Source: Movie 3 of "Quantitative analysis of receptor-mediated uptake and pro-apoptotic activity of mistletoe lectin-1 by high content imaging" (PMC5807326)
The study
The authors use automated live confocal imaging (Yokogawa CV7000s) and image analysis to study how mistletoe lectin 1 (ML1), a plant ribosome-inactivating protein with a sugar-binding chain, binds, enters and affects cultured mouse tumour cells.

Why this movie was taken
It is the ML1-treated condition of a caspase assay in the doxorubicin-resistant variant of the mouse breast cancer line 4T1; a separate movie shows untreated cells. The caption gives 2 µg/mL ML1 (a related figure legend in the paper says 200 µg/mL), 0–72 h, 40x. Blue: nuclei (Hoechst 33342). Green: CellEvent caspase-3/7 reagent, non-fluorescent until cut by active caspases, after which its dye binds DNA and fluoresces. Red: ML1 labelled with Alexa Fluor 647, added just before imaging. Single panel, channels merged. The methods state one image every 4 h for up to 72 h; the file repeats frames. No clock or scale bar is visible in the frames supplied.

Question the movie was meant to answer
Does caspase activity change in these cells during exposure to ML1, and if so when and in how many cells?

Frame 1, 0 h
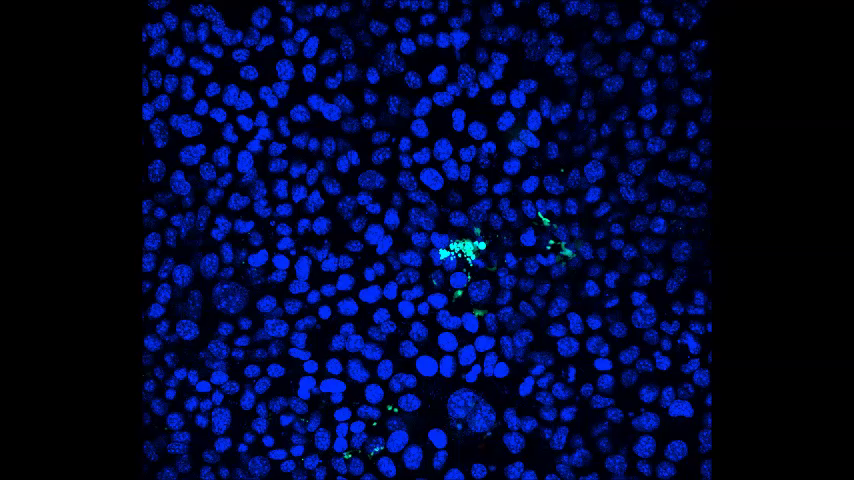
These doxorubicin-resistant 4T1 mammary tumour cells start as a crowded, largely living population, with almost all of their nuclei intact and free of caspase-3/7 signal. Hoechst reveals smooth oval nuclei, many with the bright specks of AT-rich heterochromatin typical of mouse cells. A few are giant, probably polyploid, as is common in tumour lines.

The experiment challenges these cells with ML1. From other work, its B chain binds galactose- or sialic acid-containing surface glycans and the toxin is endocytosed. Some of it travels back to the endoplasmic reticulum, from where the A chain reaches the cytosol and depurinates 28S rRNA, stopping translation. Ribosomal stress and loss of short-lived survival proteins can then activate caspases, which cut the reporter and free its dye to bind DNA. Resistance to doxorubicin, often due to drug efflux, need not protect against a protein that enters by this route.

Bound ML1 is not yet convincingly detectable, fitting its addition just before imaging. Caspase-reporter signal is confined to one cluster of small round bodies and a few scattered fragments. The cluster looks like apoptotic bodies from one or a few cells that died earlier, so it probably represents background turnover in a dense culture, the baseline for any ML1 response.

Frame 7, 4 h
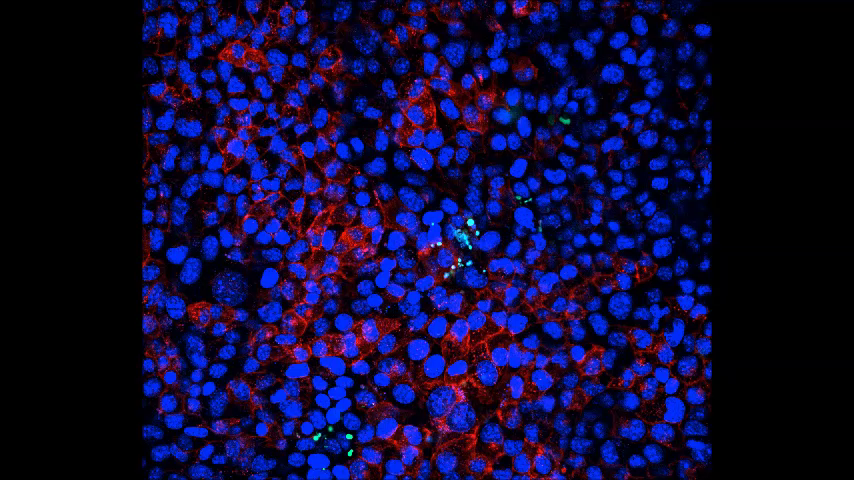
The cells have now bound ML1 and begun taking it in, but they have not yet turned on executioner caspases. ML1 outlines many cell borders, as expected for a lectin gripping surface glycans. It also appears as fine puncta inside cells, some gathered beside nuclei, notably around the giant pair, which now looks more like two nuclei in one cell. The puncta are probably endosomes, with some perhaps nearer the Golgi; this label cannot show whether any A chain has reached the cytosol.

Loading is patchy, with strongly labelled groups next to nearly unlabelled cells. Differences in surface glycans, toxin access through the crowded layer or cell height relative to the focal plane could each explain this.

Caspase-reporter signal remains in small fragments, and the original cluster has shrunk and scattered, consistent with debris dispersing or being cleared by neighbours. Heavily loaded cells keep smooth, intact nuclei, so toxin binding and uptake precede any widespread caspase response.

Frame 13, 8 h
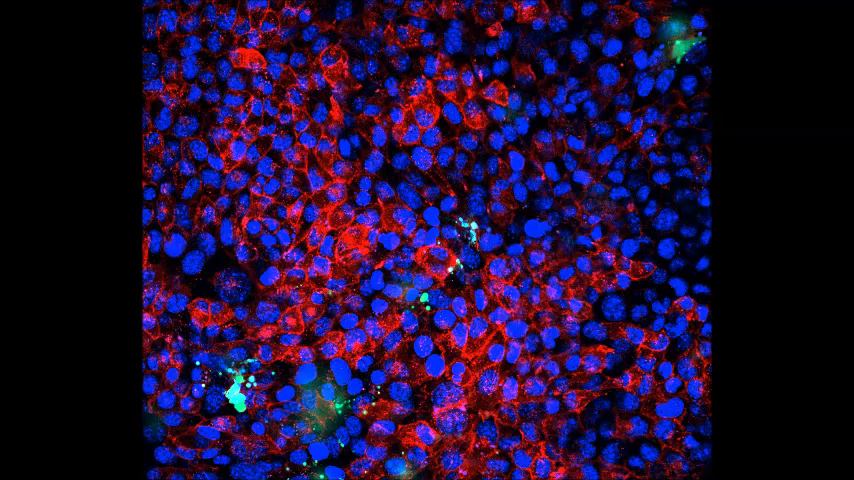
The cells keep accumulating ML1, and the first new caspase-positive deaths appear, though only at a handful of sites among several hundred cells. ML1 now marks borders and fills cytoplasm with puncta in many cells that were faint at 4 h, so binding and uptake are still continuing. Uptake remains uneven.

A new cluster of rounded, caspase-reporter-positive bodies has the look of a cell already broken into apoptotic bodies. Smaller fragments and diffuse reporter glows lie elsewhere; the glows are probably dying cells that have rounded up above the focal plane. This delay would fit toxin trafficking and translation arrest preceding caspase activation, but so few deaths could still be ordinary turnover.

The most heavily loaded cells mostly retain intact, reporter-negative nuclei, so total bound or internalised ML1 does not yet predict which cell dies. An ML1 band now separates the giant nuclear pair, making two adjoining cells as plausible as the single binucleate cell suggested earlier.

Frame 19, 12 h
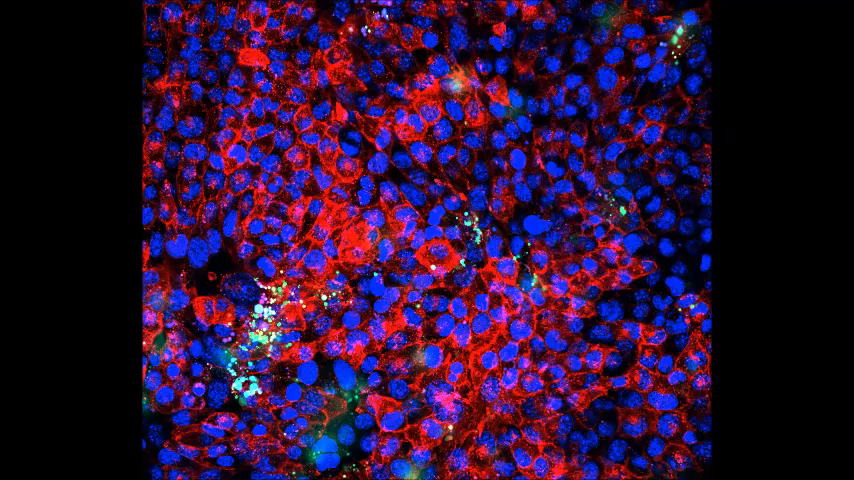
Caspase-driven death is picking up locally while most cells keep loading ML1. Beside the cluster seen at 8 h, a second, wider field of reporter-positive bodies now occupies a spot where an intact, ML1-bearing cell nucleus lay, so at least one cell there has probably activated executioner caspases and broken up within four hours. The older cluster has loosened into separate round bodies, and small new fragment groups appear at several other sites.

Some fragments carry ML1 as well as reporter. This fits death of loaded cells, but ML1 could also bind glycans exposed on debris. Others combine Hoechst and ML1 with little reporter, perhaps because their DNA is inaccessible or their caspase activity was low.

ML1 continues to build up at borders and in cytoplasm, reaching previously faint cells. Yet the brightest cells still mostly have intact, reporter-negative nuclei. The giant nuclei abut again, with an ML1 patch over their junction and no border between them, so one binucleate cell is once more the better reading. Reporter covers about 1.7% of the field, against 0.7% in untreated cells at the same hour. A lead that small, from a few dying cells in one field each, could be a toxin effect or ordinary turnover.

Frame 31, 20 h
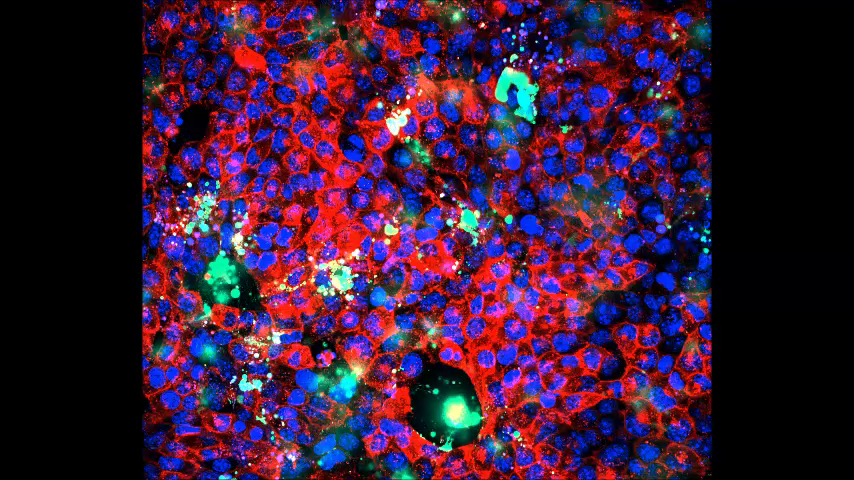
Caspase-driven death is now accelerating but asynchronous, with separate cells crossing the threshold hours apart. By 16 h, several new strongly reporter-positive masses have formed. By 20 h, some of these have broken into looser bodies, while fresh deaths appear elsewhere, including a reporter-positive arc curving around a nucleus.

The most striking death is that of the giant, probably binucleate cell. Its two nuclei, intact at 12 h, are gone by 16 h, and in their place lies a smooth-edged, ML1-poor cavity about four ordinary nuclei across, with a bright reporter mass inside. The cavity barely changes by 20 h, so it formed fast. It is centred on the lost pair and is probably largely the footprint of one very large cell that condensed or let go, although swelling of the dying cell or recoil of the layer could have widened it. At the left, the other giant nucleus, still present at 16 h, likewise gives way to a reporter-positive cluster in a dark space. Both of the largest nuclei are thus lost early, which may be chance.

Most cells, with about 375 nuclei against about 405 at the start, stay reporter-negative while their ML1 load rises. Untreated cells show nearly the same reporter area at 20 h (about 7% against 8%), so the spread of deaths cannot yet be credited to ML1.

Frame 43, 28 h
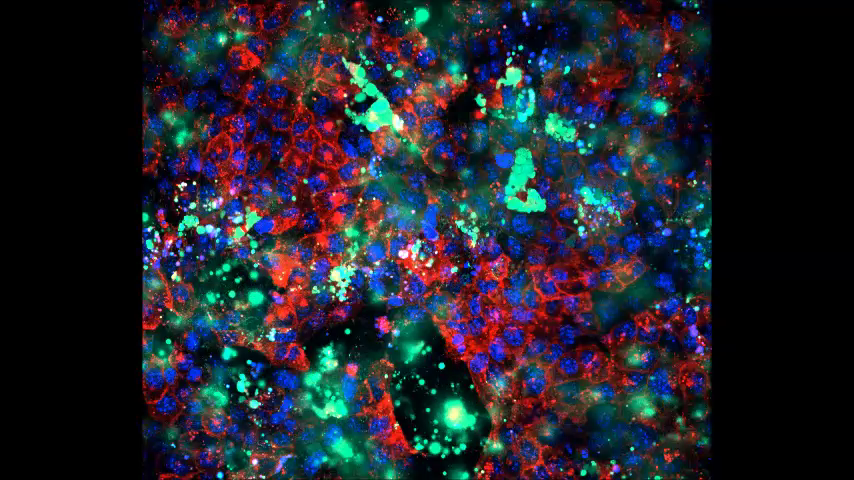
The monolayer is now breaking apart as caspase-driven death spreads from scattered cells to whole neighbourhoods, with the sharpest change between 24 and 28 h. Near the large cavity, ML1-loaded cells still present at 24 h have given way by 28 h to reporter-positive bodies and open gaps. New blebbed masses appear elsewhere, while the earlier arc has fragmented. Diffuse reporter glows probably come from dying cells rounded up above the focal plane.

The cavity left by the giant cell lengthens and joins these gaps, so its later growth probably comes from loss of bordering cells and retraction of the layer. Apoptotic cells generally lose adhesion as caspases cut junction and cytoskeletal proteins.

ML1 signal falls for the first time, by about 40% and most clearly at borders, while bright spots persist beside some nuclei. Hoechst dims alongside it, so a focal shift as the layer lifts probably contributes as well as any surface loss, internalisation or degradation. About 240 nuclei remain reporter-negative, so death is still asynchronous. Untreated cells carry at least as much reporter at this hour (about 27% of the field against 21%), yet keep a continuous layer with more intact nuclei. The break-up of the layer, more than the reporter itself, therefore points to ML1.

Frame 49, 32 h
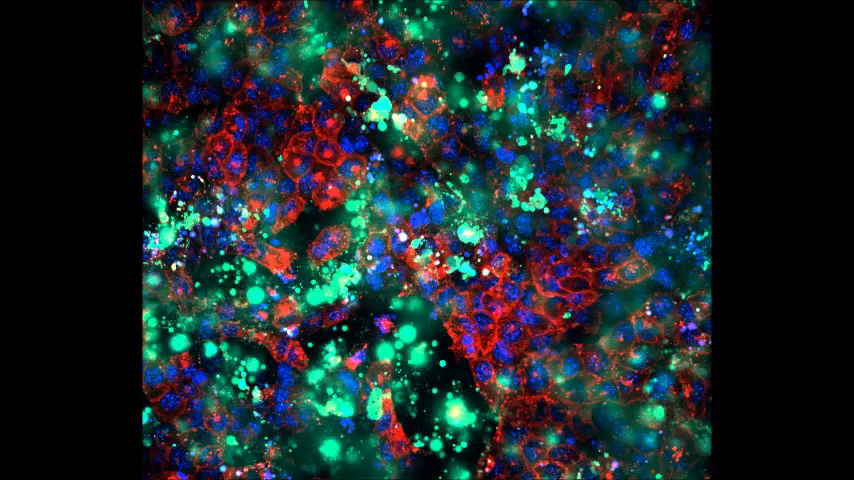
Caspase-driven death is now carving the monolayer into islands, as surviving cells lose neighbours and probably pull in toward the contacts that remain. On the left, an ML1-loaded sheet has opened into gaps, leaving one oval cell with an intact, apparently double or lobed nucleus almost alone beside a new bank of reporter-positive bodies. A new death also appears along the cavity's edge, and others near the centre of the layer.

The dense masses of 28 h have loosened into separate bodies, so disassembly continues for hours after caspase activation. Larger smooth reporter-positive spheres now occupy the gaps. They may be swollen apoptotic bodies, though lying out of focus would also enlarge them.

Surviving islands keep reporter-negative nuclei, sharp ML1 borders and compact juxtanuclear ML1, probably in late endosomes or near the Golgi. The border loss I noted at 28 h was therefore not uniform, and cell loss or focus may explain much of it. Even heavy loading does not fix when a cell dies.

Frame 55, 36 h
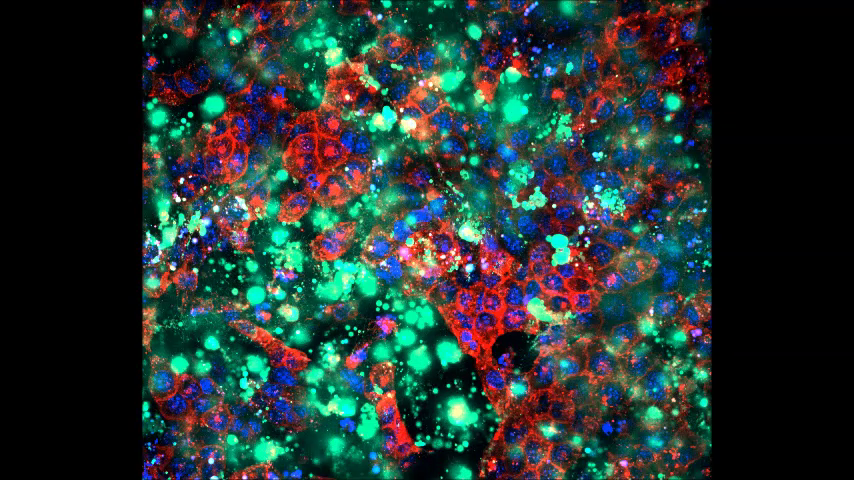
Caspase-driven death is now breaking into the surviving islands themselves, while the remaining cells draw tightly together. Inside the strongly ML1-loaded sheet beside the large cavity, a second smooth-edged gap has opened within four hours where nuclei lay at 32 h. A mottled nuclear remnant sits in it, and new reporter-positive masses lie nearby. Its rounded rim, with ML1-rich cells packed along it, suggests that a tensed sheet recoiled around lost cells, though a swollen dying cell could leave a similar void.

On the left, a bright ML1-loaded cell has given way to reporter-positive bodies, and the isolated oval cell has become smaller and angular yet still lacks nuclear reporter signal. ML1- and reporter-bearing granules crowd around intact nuclei near the centre, perhaps debris engulfed by neighbours or merely stuck to them.

Many survivors keep intact, reporter-negative nuclei with strong ML1 borders and juxtanuclear pools, and borders sharpen in some cells at right, so a general loss of surface ML1 is unlikely.

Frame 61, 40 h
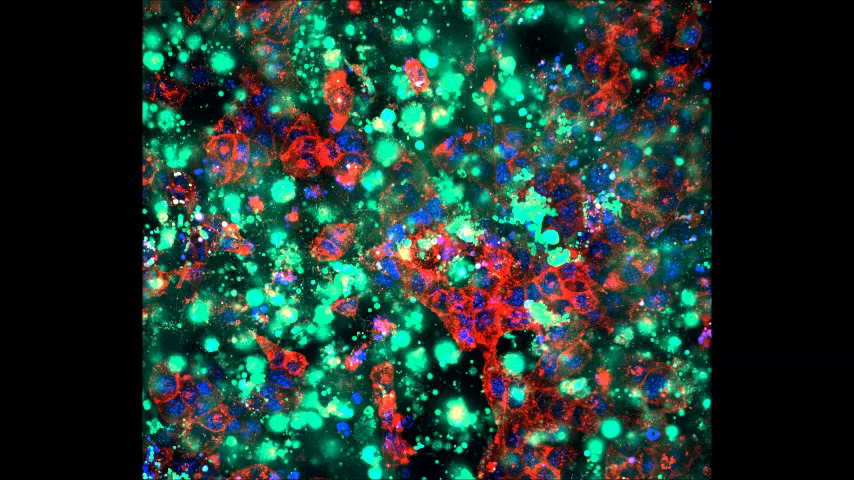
Caspase-driven death now takes whole patches at once: the upper-centre layer, still carrying many intact nuclei at 36 h, is largely replaced by reporter-positive spheres and empty space. The few cells left there are compact and ML1-dense, one a narrow spindle, probably because lost neighbours and failing adhesion let them contract. The adjoining ML1-loaded group has also tightened, so its separate juxtanuclear pools now merge into dense signal; this need not mean more uptake.

In the smooth-edged gap that opened by 36 h, a reporter-positive sphere now sits where the mottled nuclear remnant lay. This strengthens the swollen-dying-cell explanation over the recoil I favoured, although the sphere could have drifted in. The ML1-rich bridge beside it has narrowed to a cord, suggesting the remaining sheet is also under tension.

The isolated oval cell and many cells on the right still have intact, reporter-negative nuclei, so sensitivity or timing remains strikingly uneven.

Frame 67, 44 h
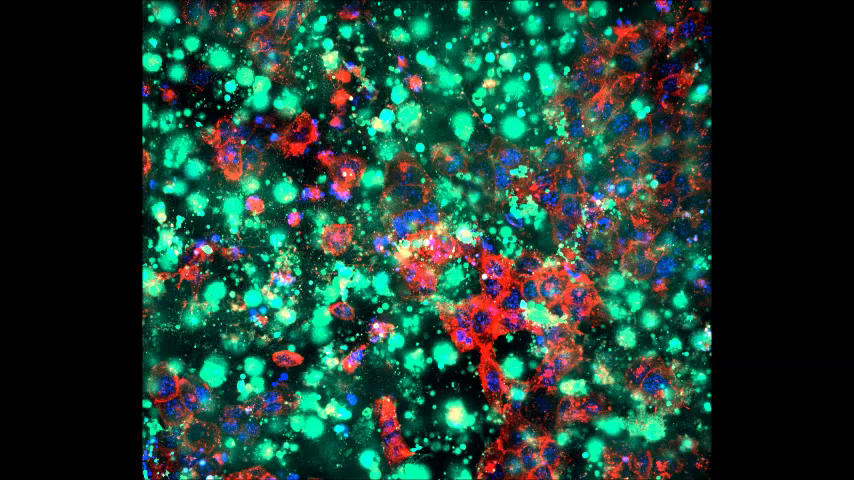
Death now reaches the compact, ML1-dense cells that outlasted their neighbours. In the upper centre, two such cells, including the spindle-like one, have shrunk within four hours to small ML1-rich bodies with Hoechst-positive fragments beside them. I read them at 40 h as survivors contracting, but they were probably already dying. These remnants show little caspase-reporter signal, so caspase activity may have been weak or brief, dye access to their DNA limited, or death partly caspase-independent; reporter-positive area could therefore undercount deaths.

The strongly loaded sheet by the large cavity has also split. Its left flank gives way around a reporter-positive body already lodged there at 40 h, distinct from the sphere in the smooth-edged gap, and leaves a separate, granular central group; the remaining cells and their narrow cord keep distinct nuclei. The isolated oval cell has become blockier, and its nucleus is blurred by ML1 speckle, perhaps an early sign of failure.

Just above that sheet, broad, weakly loaded cells still hold intact, reporter-negative nuclei, as do many on the right. This hints that lower loading may delay death, though intact heavily loaded cells argue against a simple dose rule.

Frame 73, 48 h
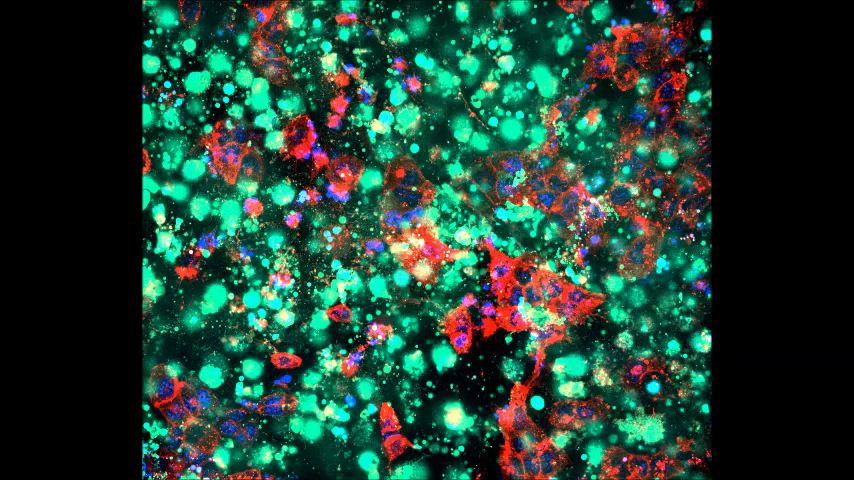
The right-hand layer, until now the main reserve of survivors, begins to fail as the strongly loaded sheet by the large cavity comes apart. Intact nuclei at upper right give way to gaps with reporter-positive bodies, leaving tighter islands. At lower right, an ML1-outlined nucleus is replaced by a compact Hoechst- and reporter-positive sphere in a round void. This supports a swollen dying cell as one source of smooth-edged gaps.

The sheet's left end has separated as a small island with clear nuclei, with ML1-rich nuclear fragments between it and the remainder. The cord has parted from its old attachment, leaving a pointed stub, and a thinner strand now links the sheet's right side to cells below. Loss of intervening cells under tension probably broke these links.

The blocky isolated cell has disappeared, leaving small reporter-positive bodies and scattered ML1, so its blurred nucleus probably was an early sign of death. Other heavily loaded cells still hold reporter-negative nuclei.

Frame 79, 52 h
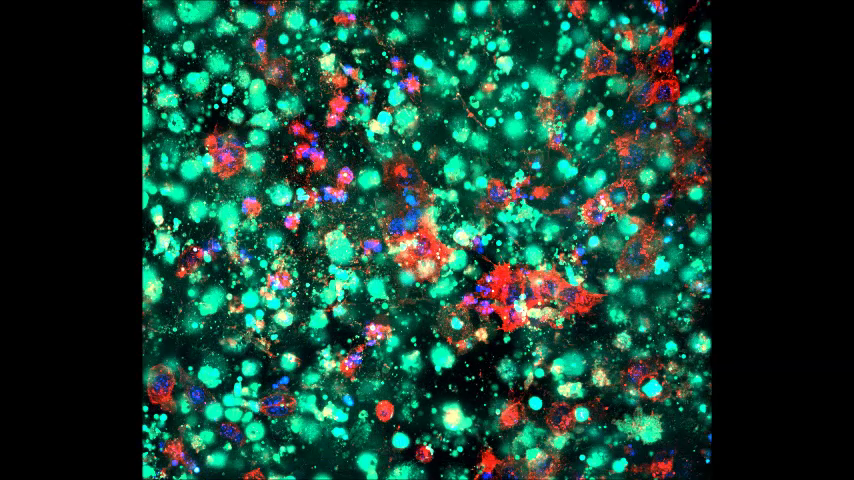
The remaining cohesive islands are now collapsing, and at most about a tenth of the starting nuclei still look reporter-negative. The small island that split from the strongly loaded sheet, with clear nuclei at 48 h, is replaced by a round, granular, ML1-poor ghost around a condensed Hoechst- and reporter-positive nucleus. This is probably a swollen, permeabilised cell in secondary necrosis, a plausible route to the smooth-edged voids.

The sheet itself has lost its lower cord and contracted; its spiky margin suggests retraction fibres, and fragmented nuclei gather at its left end. Most cells below the cord have gone, and the neighbouring spindle-shaped pair has given way to small, ML1-dense round bodies. At upper left, a heavily loaded cell has become ML1-rich bodies and Hoechst fragments with little reporter, again suggesting undercounting.

Most broad, weakly loaded cells above the sheet have also disappeared, so lower loading gave at best a short delay. A few intact, reporter-negative nuclei remain, mainly at right and lower left.

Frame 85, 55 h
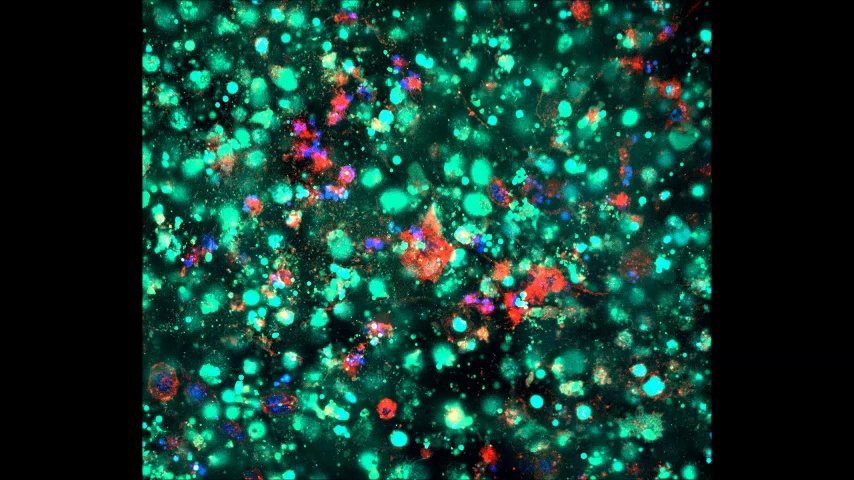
The layer has now lost nearly all of its remaining cells, and the right-hand reserve goes in this single interval. The heavily loaded cells at upper right, with intact nuclei at 52 h, are reduced to ML1-rich bodies, Hoechst fragments and reporter-positive spheres. Most ML1-outlined cells below them have vanished too.

The strongly loaded sheet by the cavity has lost its spiky left end and shrunk to a compact mass with barely distinguishable nuclei. A long thin strand remains where its right-hand tip lay, which fits a retraction fibre still anchored to the substrate while the cell body collapsed or detached. Large smooth reporter-positive bodies appear above the central mass, where a Hoechst-positive group has been lost; they are probably swollen dying cells, or cells lifted out of focus.

A few reporter-negative nuclei persist at lower left, some in weakly loaded cells, so my 52 h view that low loading gives only a short delay may be too strong. Their stillness and ML1-speckled nuclei leave viability uncertain.

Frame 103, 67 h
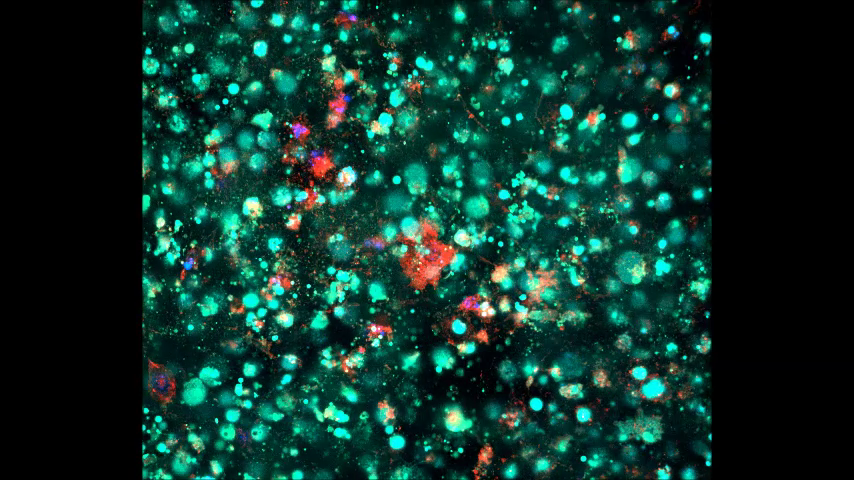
The last cells with recognisable nuclei are now dying, and the culture is becoming degrading debris. The strongly loaded sheet by the cavity breaks down abruptly by the 60 h image into a granular mass that loses ML1 while gaining caspase reporter. At lower left, one nucleus gives way to a reporter-positive sphere, while two ML1-speckled oval cells, one there and one above the sheet remnant, hold their shape through 64 h but are gone in the next image, four hours later. At the far left edge, one cell keeps a reporter-negative nucleus but has become angular, so its viability is doubtful.

Some Hoechst- and ML1-rich remnants that carried little reporter now gain it. The undercounting I inferred may therefore partly be a delay: as membranes fail, dye already freed elsewhere could reach their DNA, without new caspase activity.

Reporter and ML1 both dim across the field in the newest image (reporter by about 15%, ML1 by about a quarter), even over the unmoving cell at the far left edge. A focus or illumination change is therefore more likely than leakage and DNA breakdown in the diffuse spheres. With late dye entry and such changes, reporter brightness no longer tracks caspase activity reliably.

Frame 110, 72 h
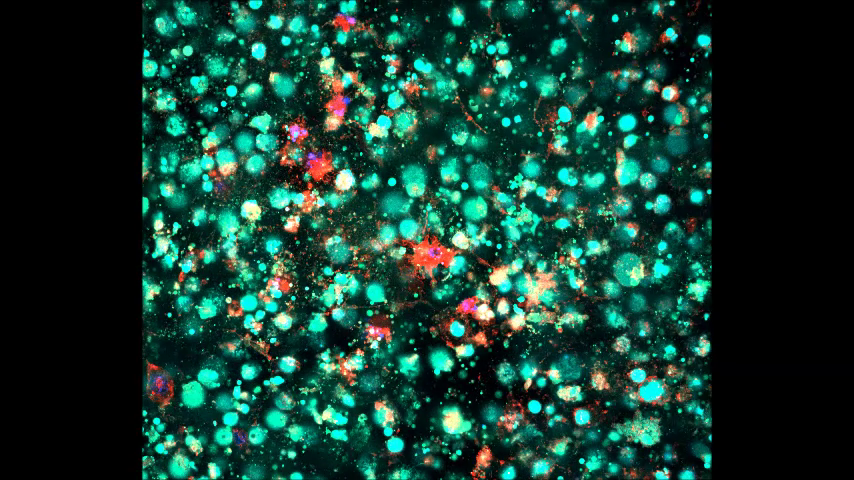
The culture is now almost entirely dead, and the main event left is the collapse of the ML1-rich central group, the one that separated from the strongly loaded sheet by 44 h. Between the last two images, four hours apart, it draws in to a small star-shaped body with spiky processes around a Hoechst-positive remnant, leaving a faint ML1 trace where its lower lobe lay. The spikes are probably retraction fibres still stuck to the substrate. So coherent a contraction suggests that part of this group still held together, though passive shrinkage would look similar. The sheet by the cavity stays as granular debris.

Most other bodies stay in place, and the large diffuse spheres brighten again together with ML1, which fits a passing focus or illumination change.

The angular cell at the far left edge and a weakly loaded one at lower left still lack nuclear reporter. Overall, caspase-positive death rose from isolated sites at 8–12 h to nearly the whole population. In untreated cells reporter covers only about 3% of the field by this time, against nearly half here, and about 190 reporter-negative nuclei can still be detected. The final destruction of the layer therefore fits an ML1 effect.

